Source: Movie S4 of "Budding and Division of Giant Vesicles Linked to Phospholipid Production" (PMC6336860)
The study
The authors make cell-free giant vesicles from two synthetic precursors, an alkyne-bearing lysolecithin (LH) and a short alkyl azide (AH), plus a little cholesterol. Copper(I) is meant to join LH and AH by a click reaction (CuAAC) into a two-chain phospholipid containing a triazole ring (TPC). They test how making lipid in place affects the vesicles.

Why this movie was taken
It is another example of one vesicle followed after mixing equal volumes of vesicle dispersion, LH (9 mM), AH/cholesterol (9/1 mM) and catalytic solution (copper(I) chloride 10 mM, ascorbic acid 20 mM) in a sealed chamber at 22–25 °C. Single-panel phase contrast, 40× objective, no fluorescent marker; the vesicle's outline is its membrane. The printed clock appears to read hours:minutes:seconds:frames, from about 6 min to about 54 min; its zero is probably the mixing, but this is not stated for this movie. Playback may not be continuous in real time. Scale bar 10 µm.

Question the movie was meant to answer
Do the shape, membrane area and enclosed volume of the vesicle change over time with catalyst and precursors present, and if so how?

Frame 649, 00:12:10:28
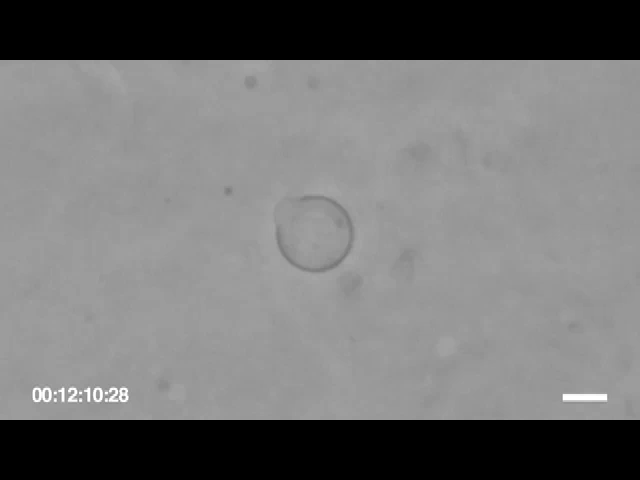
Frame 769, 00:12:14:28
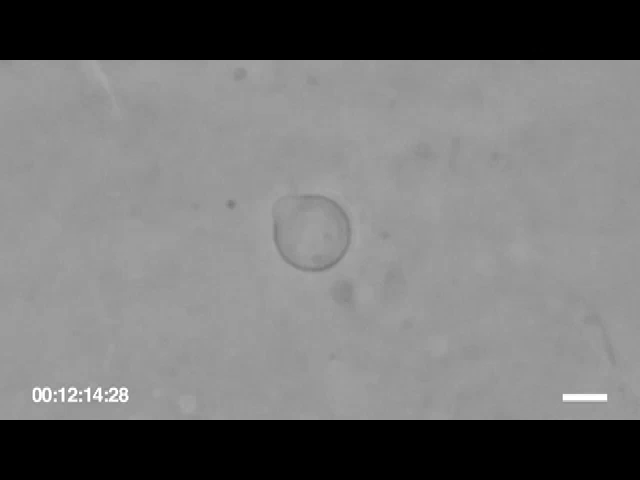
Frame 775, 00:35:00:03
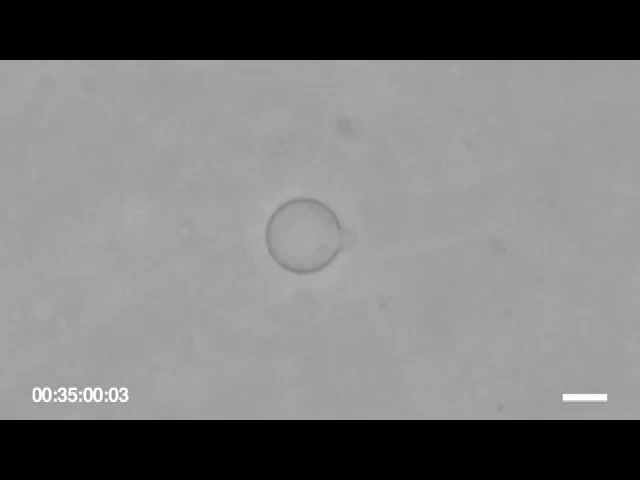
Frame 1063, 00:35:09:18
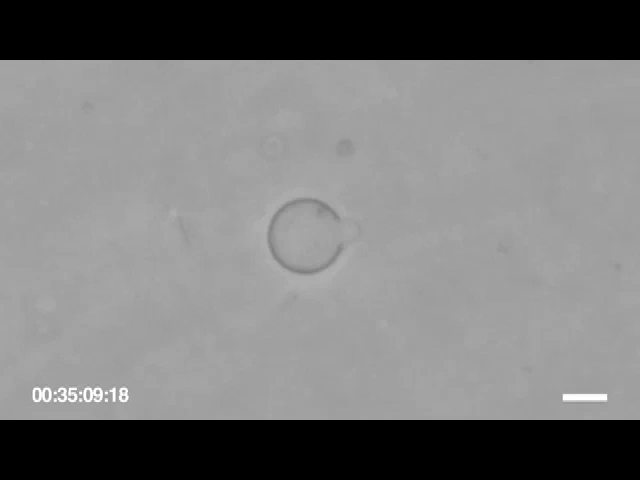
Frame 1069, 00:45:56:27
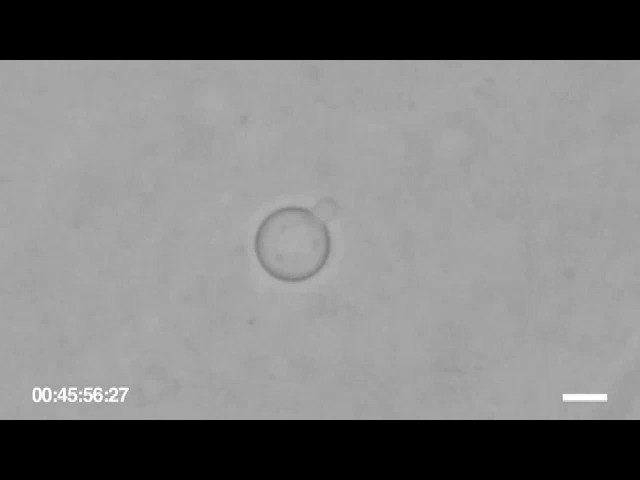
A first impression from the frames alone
The outer bilayers lose area that the faint bud cannot account for. Frames: the strongly contrasted body narrows from 16.7 to 16.1 µm, about 6-7% of its area, and ends as a closed circle. The outgrowth is always much fainter than the body. Inference: if the bud is inner bilayer pushed through opened outer ones, the balance 'body plus bud equals starting area' can close only for the inner bilayer. Each outer bilayer also ends roughly 50-60 µm² smaller, yet none of that membrane is in the bud, and a mouth 3-7 µm wide explains only part of it and only while it is open. The outer membrane would then have been shed, dissolved as lysolipid-rich aggregates, or folded (the thickened patch is a candidate). A shrinking, taut outer shell could itself squeeze the lumen and inner bilayer out through its hole, making bud formation an extrusion and not a growth event. The area balance then becomes a test of the lamellar model: a single bilayer with a low-contrast domain has no such mismatch.

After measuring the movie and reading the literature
Vesicle's thick wall shrinks beside a thin bud
In 3 of 3 measured synthetic vesicles the dark wall lost 6%, 11% and 37% of its area while a paler, probably thinner, bud came out of a gap in it; where the lost membrane goes could not be settled from these movies.

What could not be tested comes first. Nobody has counted the bilayers in these vesicles, tension was not measured, and no control movie exists. The one test available here for where the lost membrane goes, a contrast-weighted balance, came out undecided.

The area loss itself is real. In S4 the dark wall's radius falls from 36.69 to 35.55 px in sharp frames, 6.1% of its area, and it ends as a closed outline. S1's wall ends at 0.89 and S2's at 0.63 of the start: 3 of 3 measured vesicles. The bud is paler in all three. In S4 much of the loss coincides with a gap opening at 12 min, from about 30° to 54°, while the body has barely narrowed; later narrowing largely closes that gap. S2 instead loses wall over several blocks, so this timing belongs to S4, with S1 similar but less sharp.

The best reading is a wall of several bilayers that opens, with fewer bilayers running on into the bud (75%). S1 shows dark free edges under a pale cap, dye is weaker in buds, and S2's bud stays paler at equal radius. This remains inferred. S4 alone would also fit a single bilayer that deflates, since its geometric area closes at 0.98-1.01 with volume down to about 0.9.

Is the loss one that the bud cannot account for? With the wall's current contrast as the unit, S1 nearly balances (0.97-1.00), S4 falls short (0.93-0.96) and S2 ranges from 0.79 to 1.12. With the sharp starting wall as the unit, all fall short (0.70-0.98). Starting medians put S1 above 1 in two blocks. Shedding, dissolution or folding is therefore neither required nor excluded. A copper-free vesicle shrank to about half its diameter with dark aggregates (Fig. S8), so wall loss without click chemistry is possible. Squeezing by the shell may help, but cannot by itself give the 13-25% geometric rise in S1 and S2.

The paper already reports the shrinking mother radius, several-bilayer wall, thinner buds and mother-to-bud transfer. It does not weight area by thickness, so its rise in S/Sinit alone does not prove net membrane growth; its NMR does show bulk TPC formation. Double- and single-bilayer vesicle segments with bilayer accounting are known (PMC11267425). What is left is a time course of wall area against gap size in three vesicles. Quantitative dye per vesicle, starting from known lamellarity, would decide it.

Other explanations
1. Authors' model: several interconnected bilayers; TPC-rich domain separates, new lipid grows, bud has fewer bilayers. It shares the thin-bud geometry; the movies cannot exclude new lipid. 
2. One bilayer with a low-contrast TPC domain (15%). For: S4 closes geometrically at 0.98-1.01 with volume 0.89-0.95, as deflation would give. Against: dye and phase both weaker; S1's dark free edges; S1/S2 do not close (1.13-1.25). S4 alone does not decide. 
3. Shedding, dissolution or folding, the first reader's proposal (35%). For: weighted total below 1 in every block of S4 under either unit, and in all S1 and S2 blocks when the starting sharp wall is the unit; wall contrast also falls in S4 and S1; dark nodules at S2's neck; without copper, a vesicle shrank to about half its diameter with dark aggregates and no bud (Fig. S8, 1 vesicle). Against: no shed material seen leaving in S4; S1 closes at 0.97-1.00 when current contrast is the unit; nodules not quantified. 
4. Taut shell squeezing out the bud: as sole cause 10%, as contributor 30%. For: S2 keeps volume at 0.97-1.00 while half moves into the bud. Against: cannot add 13-25% area. Tension was not measured. Recoil of a torn tense wall (about 5%) could suit S4, not S2. 
5. Focus or fitting artefact as cause of the area loss: under 5%; but focus does limit every contrast figure here.

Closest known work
Nearest outside paper: PMC11267425 (opened in part): giant vesicles with a double-bilayer and a single-bilayer spherical segment, dye ratio about 2:1, joined at a boundary, with total bilayer area checked by rupture (333 v 347 µm²) and shapes compared at constant total bilayer area. Same geometry and accounting; differs in trigger (triacylglycerol) and, in the parts read, no time course of wall loss. 
PMC6336860 (opened): the source; mother shrinkage, several-bilayer wall, thinner bud. 
PMC9224789 (opened by keyword): review citing the source; returned passages do not treat this. 
PMC10598287 (not opened; abstract opening): lysolipid-driven budding of unilamellar vesicles. 
Left as new: only the separate measurement of dark-wall area against gap size, in three vesicles, and the point that S/Sinit adds thick and thin membrane equally. Searches covered open titles and abstracts only.

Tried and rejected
Earlier statement that S1's bud exactly balances the wall loss: withdrawn, it holds only when the wall's current contrast is the unit. Early-step timing as a general rule: withdrawn, S2 loses wall over several blocks. Focus as cause of the wall loss: rejected by sharp frames. Even thickening of the wall as the store of lost membrane: not seen in S2 (contrast unchanged), nor in S4/S1 (contrast falls). First S2 fit failed from wrong starting radii and was rerun. S1 bud fits from frame 2143 on hit other objects or a blurred bud and were dropped; S4 frames 1796-2280 dropped for defocus. S4 bud fits are rough (R 9-10 px, sd up to 2.3). Cuts separate all blocks, so rates between them are unknown.

